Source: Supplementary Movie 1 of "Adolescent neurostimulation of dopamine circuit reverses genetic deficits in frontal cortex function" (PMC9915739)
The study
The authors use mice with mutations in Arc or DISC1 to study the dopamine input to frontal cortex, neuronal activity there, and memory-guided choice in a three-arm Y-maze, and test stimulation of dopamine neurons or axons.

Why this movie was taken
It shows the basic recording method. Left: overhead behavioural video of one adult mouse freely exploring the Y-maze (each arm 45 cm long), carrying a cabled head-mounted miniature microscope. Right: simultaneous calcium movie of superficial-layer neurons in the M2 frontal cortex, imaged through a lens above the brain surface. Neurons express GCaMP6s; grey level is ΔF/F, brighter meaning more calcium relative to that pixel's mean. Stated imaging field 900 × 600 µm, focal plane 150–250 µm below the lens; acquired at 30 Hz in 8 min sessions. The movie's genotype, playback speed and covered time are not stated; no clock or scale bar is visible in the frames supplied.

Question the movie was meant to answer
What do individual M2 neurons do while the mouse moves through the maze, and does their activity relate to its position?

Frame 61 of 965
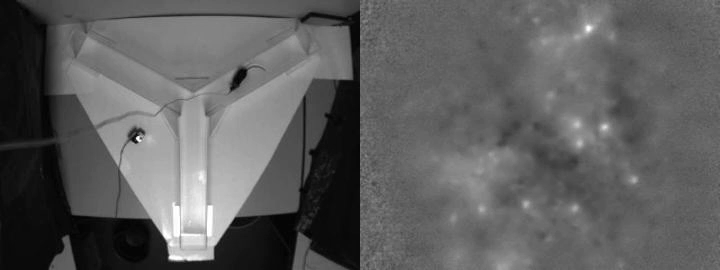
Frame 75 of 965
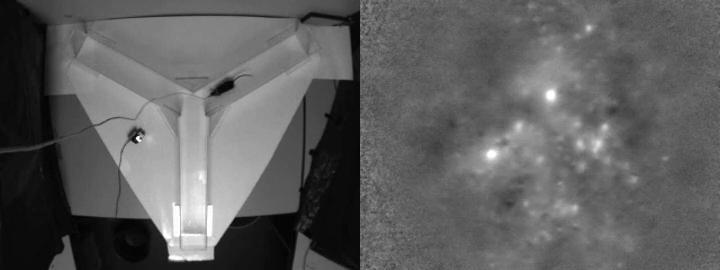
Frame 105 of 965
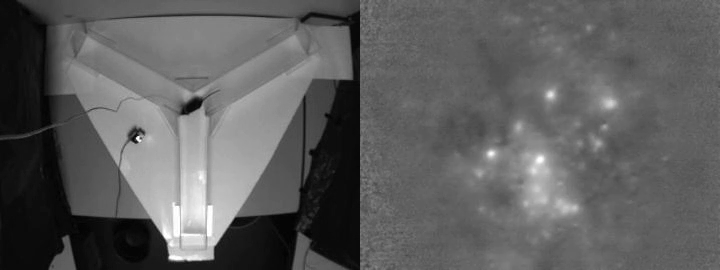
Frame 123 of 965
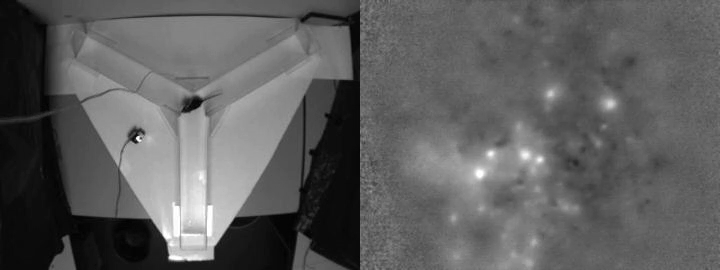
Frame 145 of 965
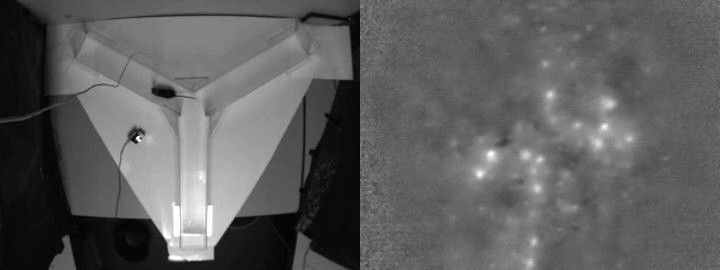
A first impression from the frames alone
Nearly the same place and heading in arm A gives almost opposite M2 patterns on two passes. Frames: the mouse is at about the same point of arm A, facing the junction, at 28 and 772, and again at about the same inner-arm point at 83 and 793. On the first pass, the outer-edge neuron is bright at 28 and several neurons are intense at 83. On the second pass, that neuron is one of the dark spots, most of the central ensemble is below its mean, and a different neuron is by far the strongest. Inference: roughly matching both position and heading makes this a sharper test than the summary's position-only correlations, and it argues that M2 here carries recent history, the coming choice (arm B the first time, the third arm the second) or internal state. Speed, posture and the slow quiet state are not matched, and there is only one pair of passes.

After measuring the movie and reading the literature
Same maze spot, busy then quiet frontal cortex
In one mouse passing the same part of a maze arm twice, far fewer frontal-cortex cells lit up anew on the second pass, and its brightest cell was fading from an earlier burst, so this pair cannot show whether the cells signal the coming choice.

What cannot be decided comes first. The claim that M2 carries history or choice here needs several passes per choice, matched for speed, in raw fluorescence. The movie gives one pass each, and the arm visited before frame 1 is unknown. The cause is untested.

What is seen: the mouse comes in along the right-hand arm twice and the calcium pictures differ. The cells stay in register to within 0.4 px. The outer-edge neuron falls from grey 250 at frame 29 to 52 at 773, while another rises from 49 to 254. Population correlations are about -0.3.

'Almost opposite' is too strong. Only 16 of 84 cells change sign clearly at the first pair and 23 of 84 at the second, where all 23 go down and none up. Removing the main global mode leaves -0.11 at the second pair. The first pair compares a paused mouse (0.05 px/frame) with a running one (1.84).

The main difference is how many cells are newly active. In equal 48-frame windows 25-27 of 84 rise on the first pass and 1 of 84 on the second; by a noise-scaled measure 20-24 against 5, and edge-scaled 12-17 against 5. The bright second-pass neuron rose at 751-761 and was fading at the matched spot. The outer neuron is not lost on that journey: it fires at 839-851, at the junction.

I therefore favour an event-rich against an event-poor spell, plus calcium carry-over (inference, about 55%). Several measurements limit this. The quiet is not one long epoch: 22-30 of 84 cells rise in windows from 697 and 721, just before the pass. Frame 83 is also mostly carry-over (4 of 36 active cells with a fresh onset). The quiet frames that 773 and 793 resemble best (r=0.56-0.57) came from the same arm; templates from elsewhere give 0.20-0.39. Edge scaling makes some 'quiet' running windows as busy as pass one. Display gain may differ, since corner noise is 1.40 v 0.75.

The source paper tests the idea with many trials and animals: Figs 2d-e and 4c show neurons whose activity at one position differs between new and old arms, peaking before the centre, using rising-phase events. Figs S2 and S4 show example traces and averages, not this comparison. Related signals are known in mPFC and M2. What remains is one anecdote and a caution about reading choice from raw frames.

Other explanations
1. Choice or history coding. For: the next arms differ, and the paper finds alternation-selective neurons before the centre. Against: one pass each; the arm before frame 1 is unknown, so the first pass cannot be labelled new or old. Not excluded; about 20%.
2. Speed, posture or movement onset as main cause. For: pause v run at the first pair; the outer neuron's 839-851 event coincides with a speed-up at 841. Against: 75 v 785 have similar speeds (1.49 v 1.22) yet differ in active cells; speed v rises r=-0.15 over windows; other speed-ups (55, 385, 489, 755, 883) have no outer-neuron event. About 10%; a likely contributor at the first pair.
3. Display gain or global background. For: frame mean held at 101.4, SD 0.06; corner noise 1.40 v 0.75 between passes; PC1 follows edge noise. Against: scaled counts still differ (24 v 5, 17 v 5) and named cells differ by about 200 grey levels. About 13% as main cause; likely exaggerates the contrast. Compression affects the noise measure.
4. Drift or refocus. Against: 0.4 px or less. About 2%.

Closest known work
Nearest: PMC9915739 (source; main passages and figures opened). Same area, maze and method; many trials show alternation-selective M2 neurons. What this pair adds: only one unaveraged example and a caution about raw frames; no new principle.
PMC10923947 (passages opened): mouse mPFC layer 5, trajectory-specific calcium tuning; position, speed and goal together explain about 13% of calcium variance. Differs: region, trained task.
PMC7488206 (passages opened): rat mPFC ensembles predict choice and reflect trajectory-dependent behaviour. Differs: electrophysiology, T-maze.
PMC5992197 (passages opened): rat mPFC in a Y-maze, retrospective but no prospective coding. Differs: region, rewarded rules.
PMC7343391 (passages opened): M2 units carry upcoming choice and sensory history. Differs: visual task, no maze.
PMC10238096 (abstract only): cholinergic and noradrenergic axons track arousal and movement state; a possible source of a slow state, not tested here.

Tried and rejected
Drift as cause: rejected. Stated frames only: widened to all matched positions. Raw anti-correlation as proof of opposition: rejected (session-mean baseline, PC1). Onset-based correlation: uninformative, about -0.03 at the stated pairs. A single quiet epoch from about 391 to 830, which I first proposed: withdrawn, because 22-30 of 84 cells rise in windows starting at 697-721. Carry-over as a feature of the second pass alone: withdrawn (frame 83: 4 of 36 active cells had a recent onset). Quiet-template match of 0.56-0.57: kept with the caveat that the template comes from the same arm. Edge-SD-normalised onset counts partly oppose the lull: at threshold 2.5, 1.93 per frame in 505-560 and 1.06 in 871-907, against 2.89 in 21-95 and 1.17 in 765-813. Tracker outliers: 9 positions between 615 and 711 were interpolated, outside both passes; my earlier figure of fifteen was wrong.

